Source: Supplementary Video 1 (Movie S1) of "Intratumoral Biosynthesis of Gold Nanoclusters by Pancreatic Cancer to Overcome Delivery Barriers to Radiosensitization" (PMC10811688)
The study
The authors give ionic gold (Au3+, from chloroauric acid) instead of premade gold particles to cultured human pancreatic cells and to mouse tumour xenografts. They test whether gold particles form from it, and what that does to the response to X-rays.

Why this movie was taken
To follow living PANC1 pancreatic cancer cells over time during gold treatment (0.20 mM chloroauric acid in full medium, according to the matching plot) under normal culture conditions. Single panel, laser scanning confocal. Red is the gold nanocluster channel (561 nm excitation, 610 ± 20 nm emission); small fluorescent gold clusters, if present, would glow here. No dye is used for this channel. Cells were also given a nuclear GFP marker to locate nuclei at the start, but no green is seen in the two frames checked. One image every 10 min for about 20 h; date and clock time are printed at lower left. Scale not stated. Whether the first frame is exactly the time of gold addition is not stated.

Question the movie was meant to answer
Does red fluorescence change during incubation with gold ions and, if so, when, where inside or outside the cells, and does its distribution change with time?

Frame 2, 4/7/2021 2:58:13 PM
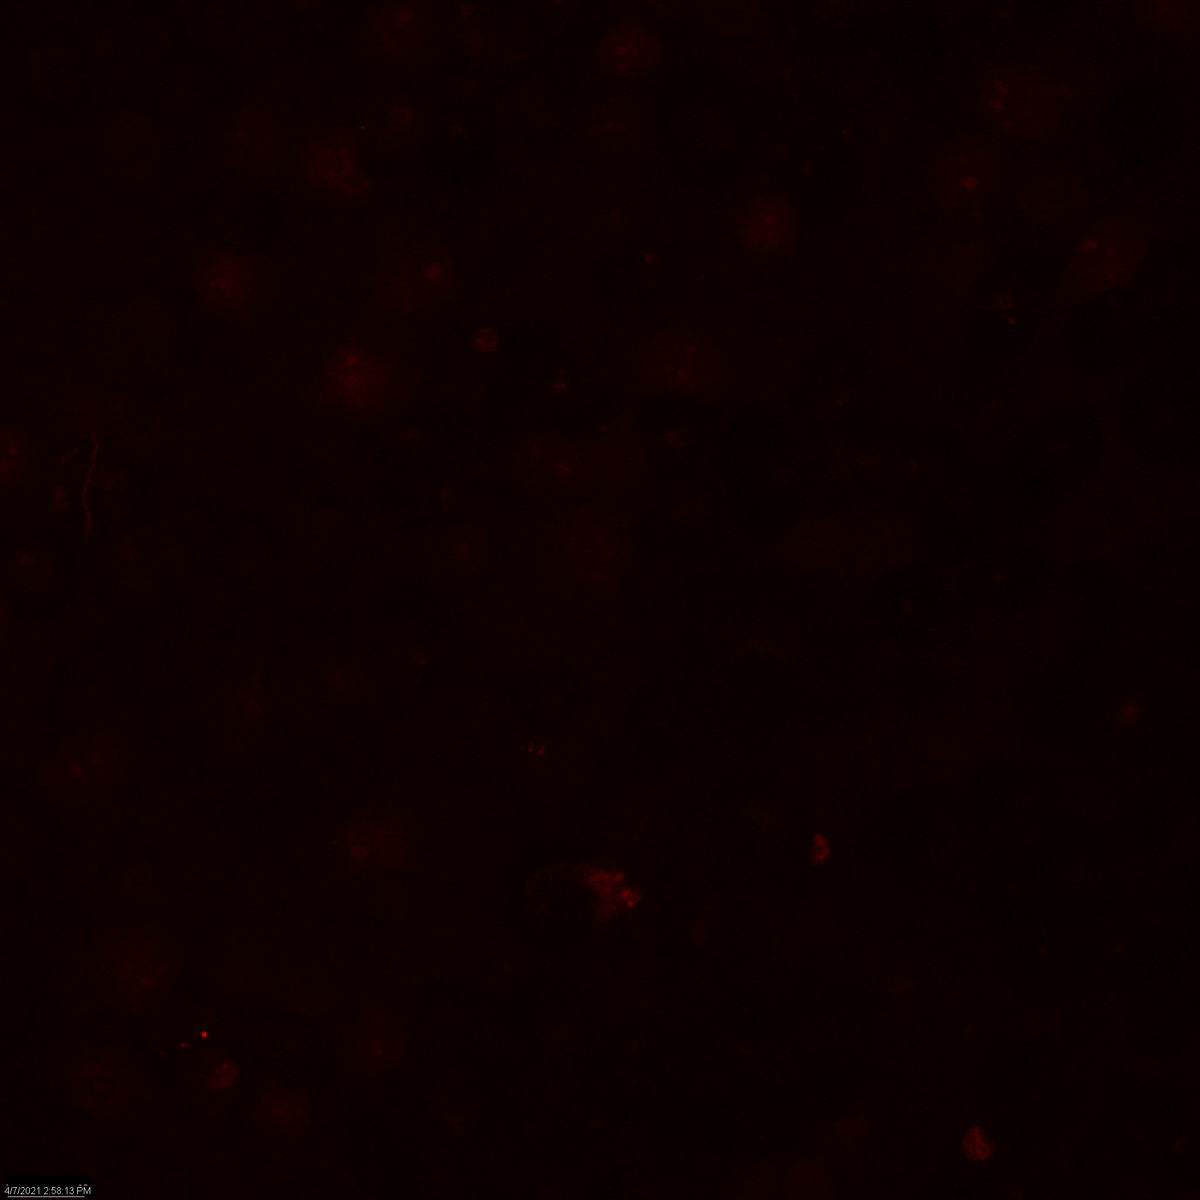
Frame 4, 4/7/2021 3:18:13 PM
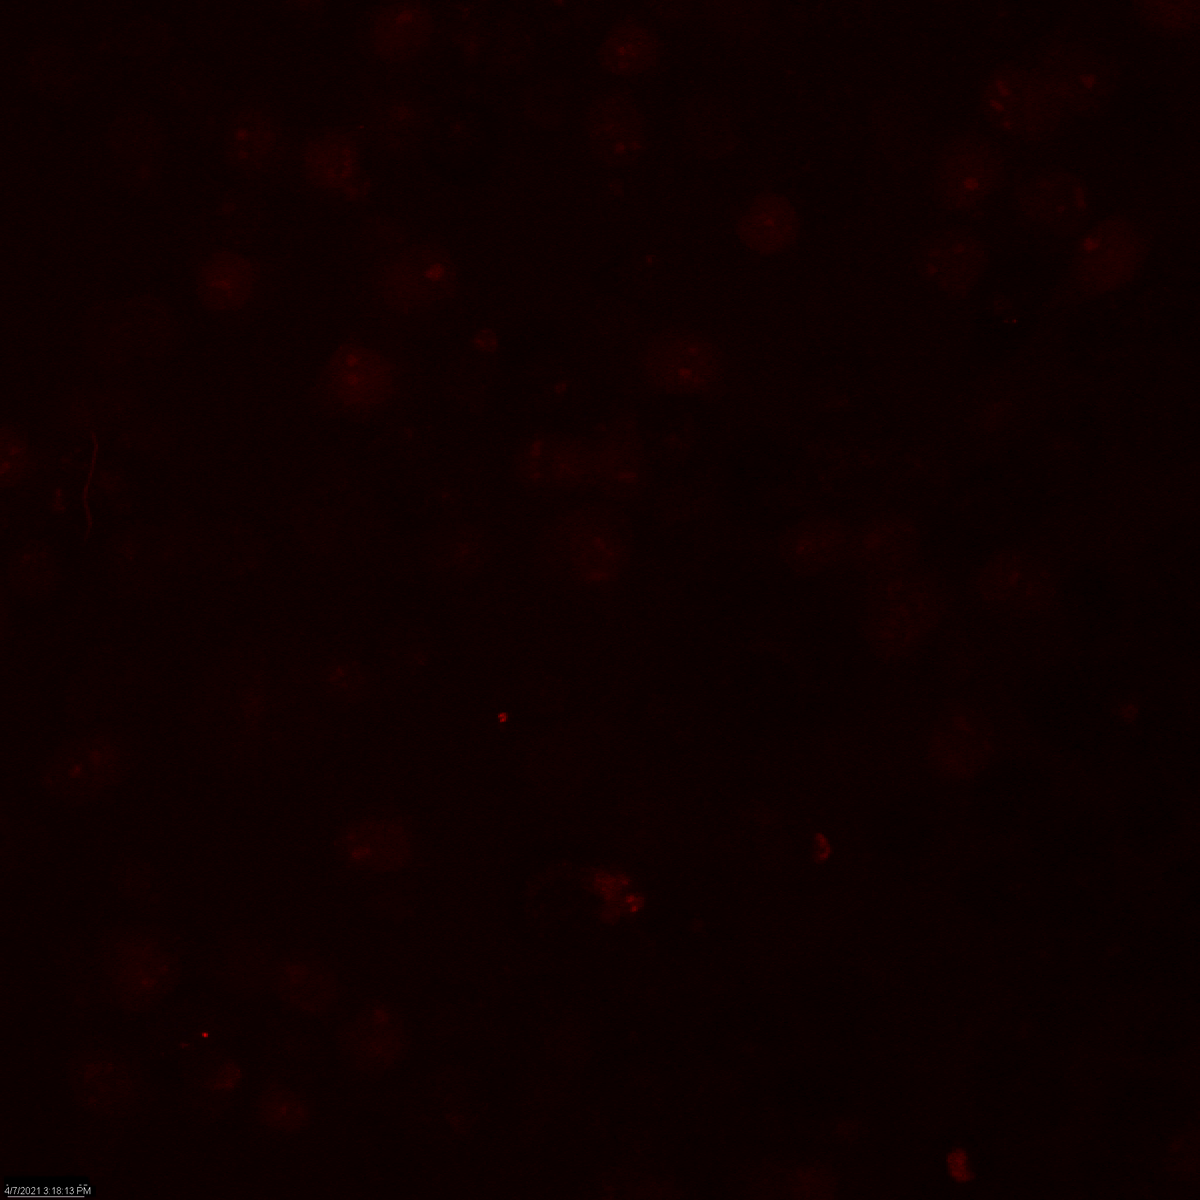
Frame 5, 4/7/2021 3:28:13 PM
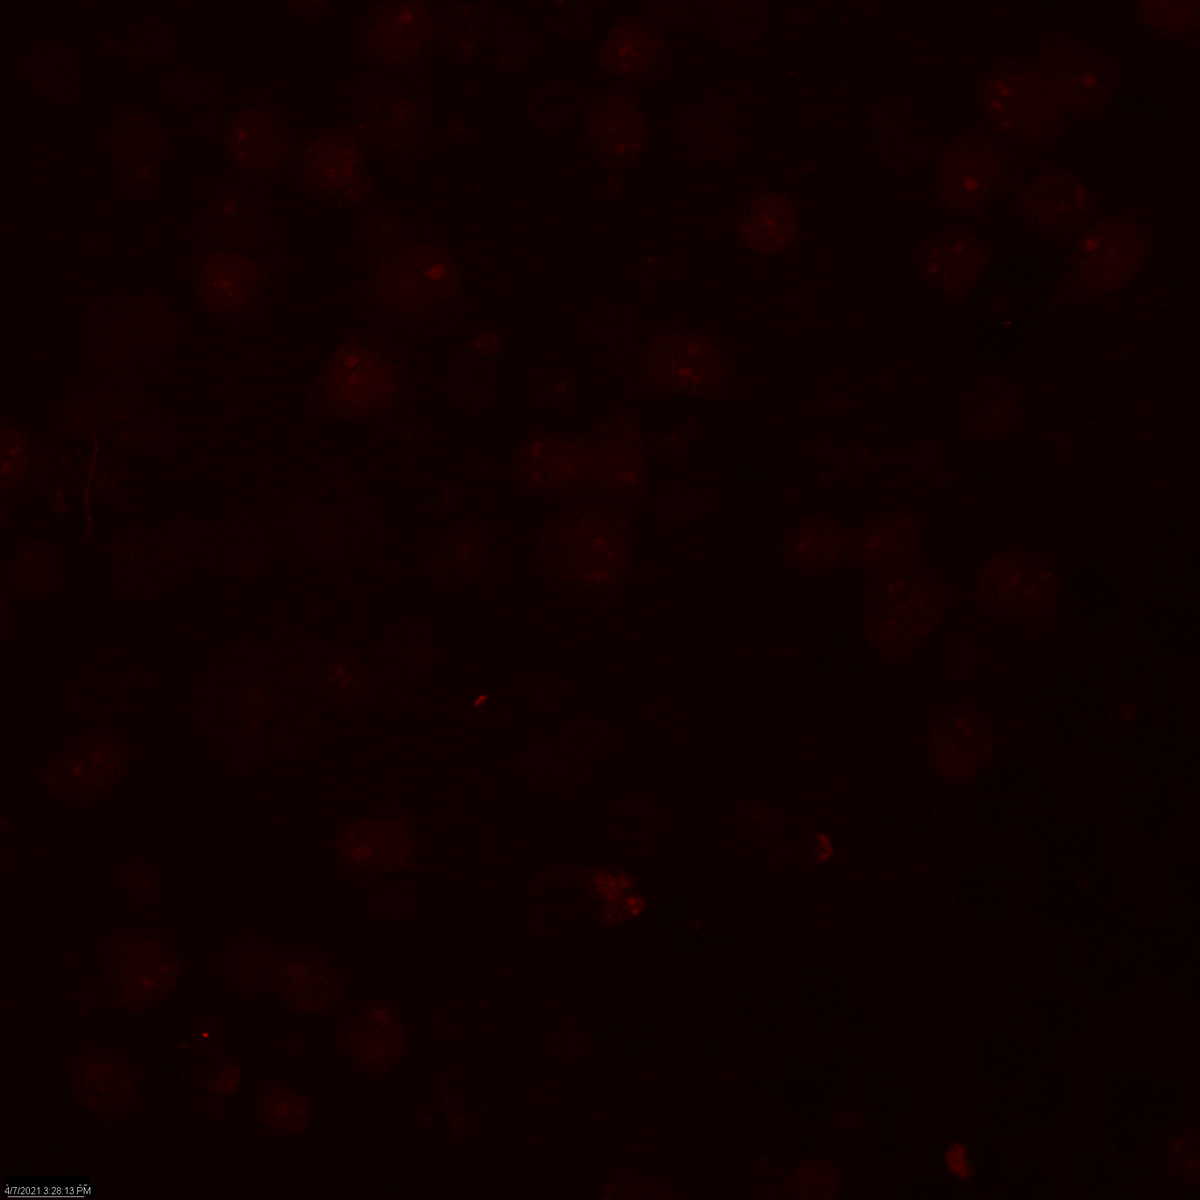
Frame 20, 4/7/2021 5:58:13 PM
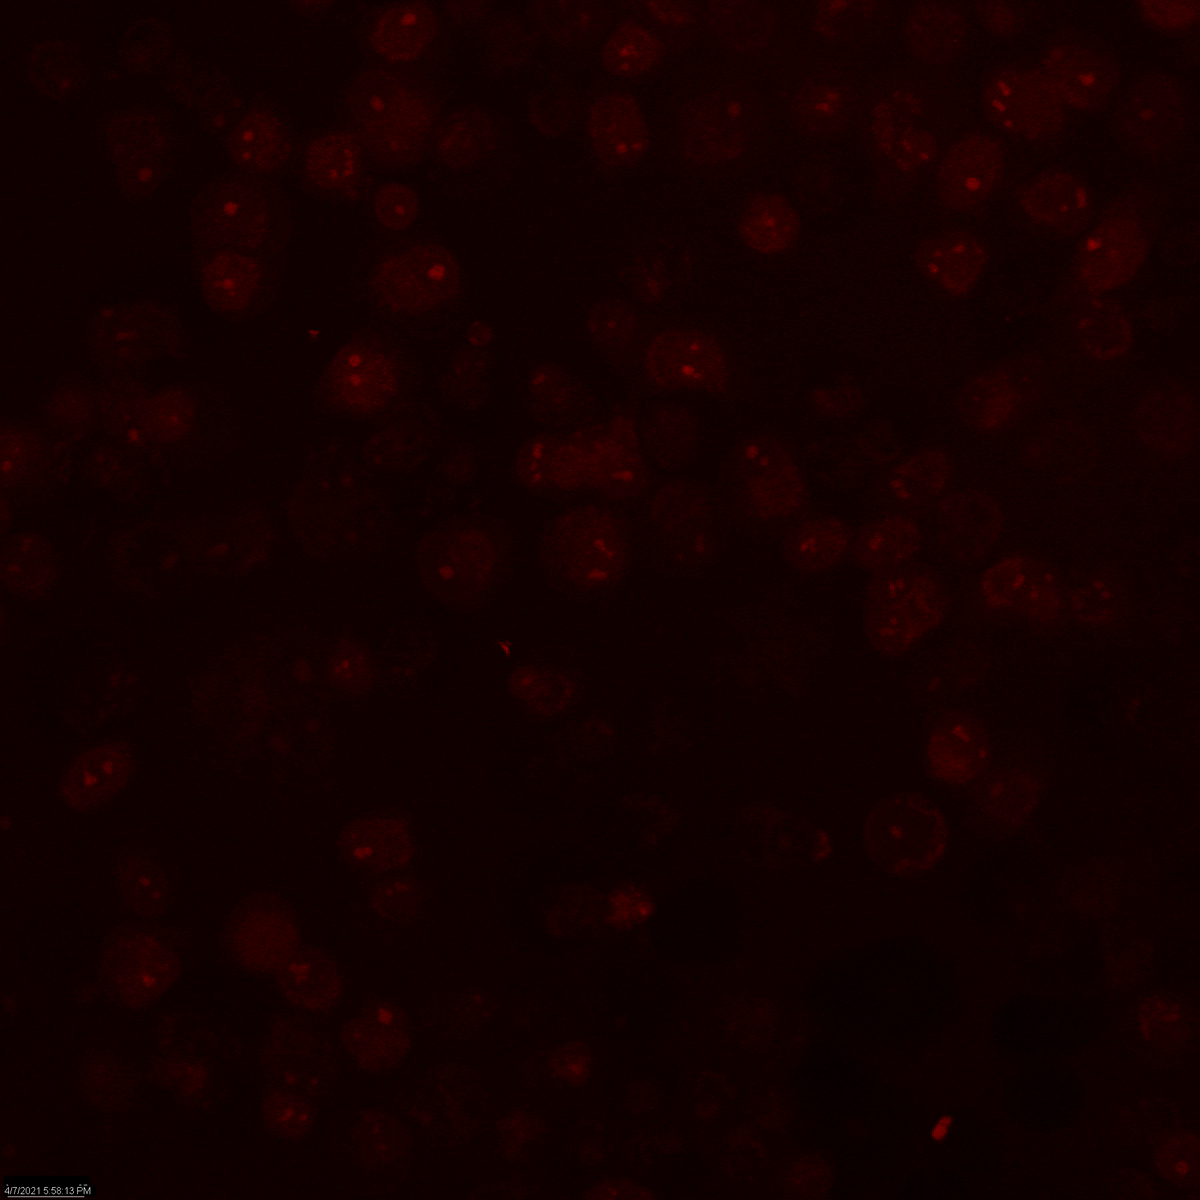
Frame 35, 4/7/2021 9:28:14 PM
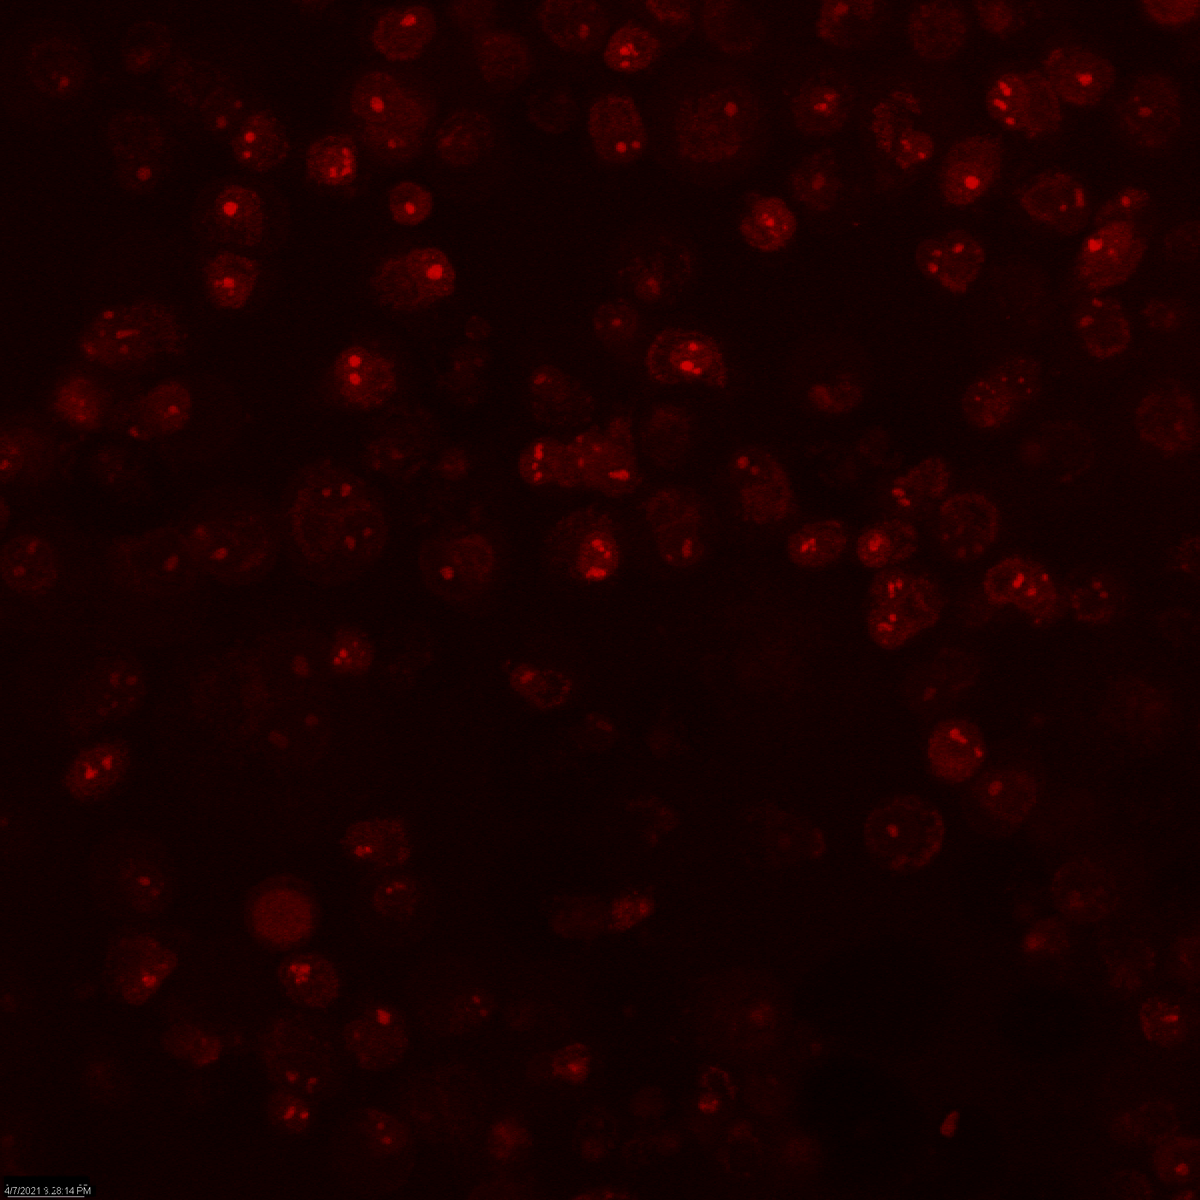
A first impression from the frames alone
Inside-out order: the probable nucleus lights hours before the cytoplasm gold must cross. Rounded bodies with foci appear first, while pale outer compartments become distinct mainly overnight. Gold entering from the medium meets cytoplasm first, so simple diffusion and binding predicts the reverse. Inference: cytosolic glutathione may hold gold as a non-fluorescent thiolate, while dense, basic, RNA-rich nuclear and nucleolar protein captures anionic gold complexes and permits emissive clusters. The late cytoplasmic rise would then mark exhaustion of the soluble thiol pool.

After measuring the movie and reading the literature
The nucleus does not glow hours before cytoplasm
In cancer cells given gold ions, the general nuclear glow never preceded the cytoplasmic glow by an hour or more in any of 12 measured cells; both begin within minutes to a few hours of each other, only the small bright spots (probable nucleoli) pull ahead early, and the rest of the nucleus gains on the cytoplasm later in 9 of the 12.

What cannot be tested comes first: this file has no nuclear dye, no cytosolic marker, no viability dye and no gold map. Nucleus and nucleolus are named from shape. The cause of any pattern is therefore untested.

The finding said that the probable nucleus lights hours before the cytoplasm. Rounded bodies with foci do appear from frame 2, and pale compartments do appear later. But close views of 15 cells show that early bodies are often whole cells, evenly filled, with the crisp nucleus emerging later as one part. In L, N and I the cytoplasm is brighter while the nucleus is dimmer.

The decisive test is onset. Using one threshold for both compartments in 12 registered cells, at 3, 5 or 8 grey levels nucleoplasm starts first in only 1 of 12, and never by an hour or more (0 of 12). Median onsets differ by 1-2.5 frames. So the start is near-simultaneous, as the paper says. Foci pull ahead quickly: over 1.2 times cytoplasm in 9 of 12 cells at frame 6 and 12 of 12 at frame 20.

Afterwards the balance shifts. Median nucleoplasm/cytoplasm goes from 0.81 at frame 20 to 1.57 at frame 115. The ratio rises in 9 of 12 cells, from frames 25-41, but only two cells go from clearly below to above, four from equal to brighter, and three never change. Half-level comes later in nucleoplasm in 11 of 12 cells, mainly because cytoplasm slows. Against me, at 20 grey levels nucleoplasm arrives first in 5 of 12 cells, which may be how the impression of an early nucleus arose (inference). Moving the regions at random keeps the ratios. Foci keep similar widths and nuclei do not shrink, yet one plane cannot exclude a focus effect.

Five of nine chosen late pale areas were first darker than the medium and then brightened at separate times. Swelling or membrane failure is my inference; Fig. S4 reports no significant viability loss at 0.20 mM in separate assays.

The glutathione idea has no long cytoplasmic delay to explain. It was not tested directly; a 2026 paper names glutathione among the reductants and sees no intracellular particles in oxidant-stressed cells.

The source paper reports simultaneous emergence, nucleoli fastest and cytosol slowest, and a constant pattern; Fig. 3F has no cytoplasm trace. The inside-out order is not real for the nucleoplasm, and early nucleolar dominance is published. What remains is a modest ratio change in 9 of 12 cells of one field.

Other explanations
1. Glutathione hides cytoplasmic gold, so the nucleus lights first. For: early foci; nucleoplasm first at 20 levels in 5/12. Against: cytoplasm visible as early or earlier in 11/12 at 3, 5 and 8 levels; in A, C, G and P cytoplasm slows early rather than rising late. No thiol test. 0.04.
2. Paper's reading: everything emerges together and pattern is constant. The first half fits my onset data well (median difference 1-2.5 frames). The second does not: ratio changes in 9/12. As a full description 0.15.
3. Focus drift or settling brings nuclei into plane. For: one plane; change clusters at f25-27 in A, C, E, G, P; early frames look softer. Against: foci in those nuclei keep similar width; H, I, N do not change. Cannot be excluded without z-stacks. 0.2 as main cause of the ratio rise.
4. Display gain, scaling, saturation. Against: equal values diverge within the same frames. 0.03.
5. Cell death or membrane change exposes nuclear binding sites. For: rounded and swollen bodies, dark-to-bright areas. Against: Fig. S4 MTS, JC-1 and AO/PI report no significant loss at 0.20 mM, though not in this imaged field. 0.35 as cause of the nuclear rise; untested.
6. Nuclear GFP bleed-through. Against: no green; nucleoplasm of A rises 6 to 120 levels over the movie. 0.03.

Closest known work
Nearest: PMC10811688 (source, opened) - same movie, already reports simultaneous emergence, nucleolar dominance, slow cytosol. Left as new: only the per-cell ratio change (9/12) and the 3/12 that keep bright cytoplasm.
PMC7483505 (opened at passages): PEG-gold in MCF7; proposes reduction from outside towards the nucleus from proteomics and Raman; same direction as a later nuclear gain, but different reagent and no live compartment timing.
PMC9284136 (review, opened at passages): nuclear localisation of cell-made gold repeatedly seen; passages read give no order.
PMC13281188 (opened at passages): HAuCl4 in human cells, cytoplasmic particles by TEM; glutathione named among reductants and oxidant-stressed HeLa form no intracellular particles; different readout.
PMC6959255 (opened only for nucleus words; abstract seen): homogeneous intracellular gold in A549 at low dose; no order found.
Six searches of open PMC found no timing of nucleolus, nucleoplasm and cytoplasm in living cells; non-open literature not reached.

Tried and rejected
My first title, 'nucleus glows after the cytoplasm', withdrawn: the onset test shows near-simultaneous starts, and half-level timing is driven by the later plateau. My earlier 'overtaking in nine cells' corrected: those nine are ratio rises, and only two go from clearly below to clearly above. Gain and saturation. Background, end frame and region jitter: direction kept. Focus drift: not supported, not excluded. Shrinkage: not supported in 4 cells. Cell J dropped (moving neighbour). Fixed halo points: faint and inconsistent, unused. Pixel half-time map edges: biased by blur and movement, unused. First registration script failed on a library argument.

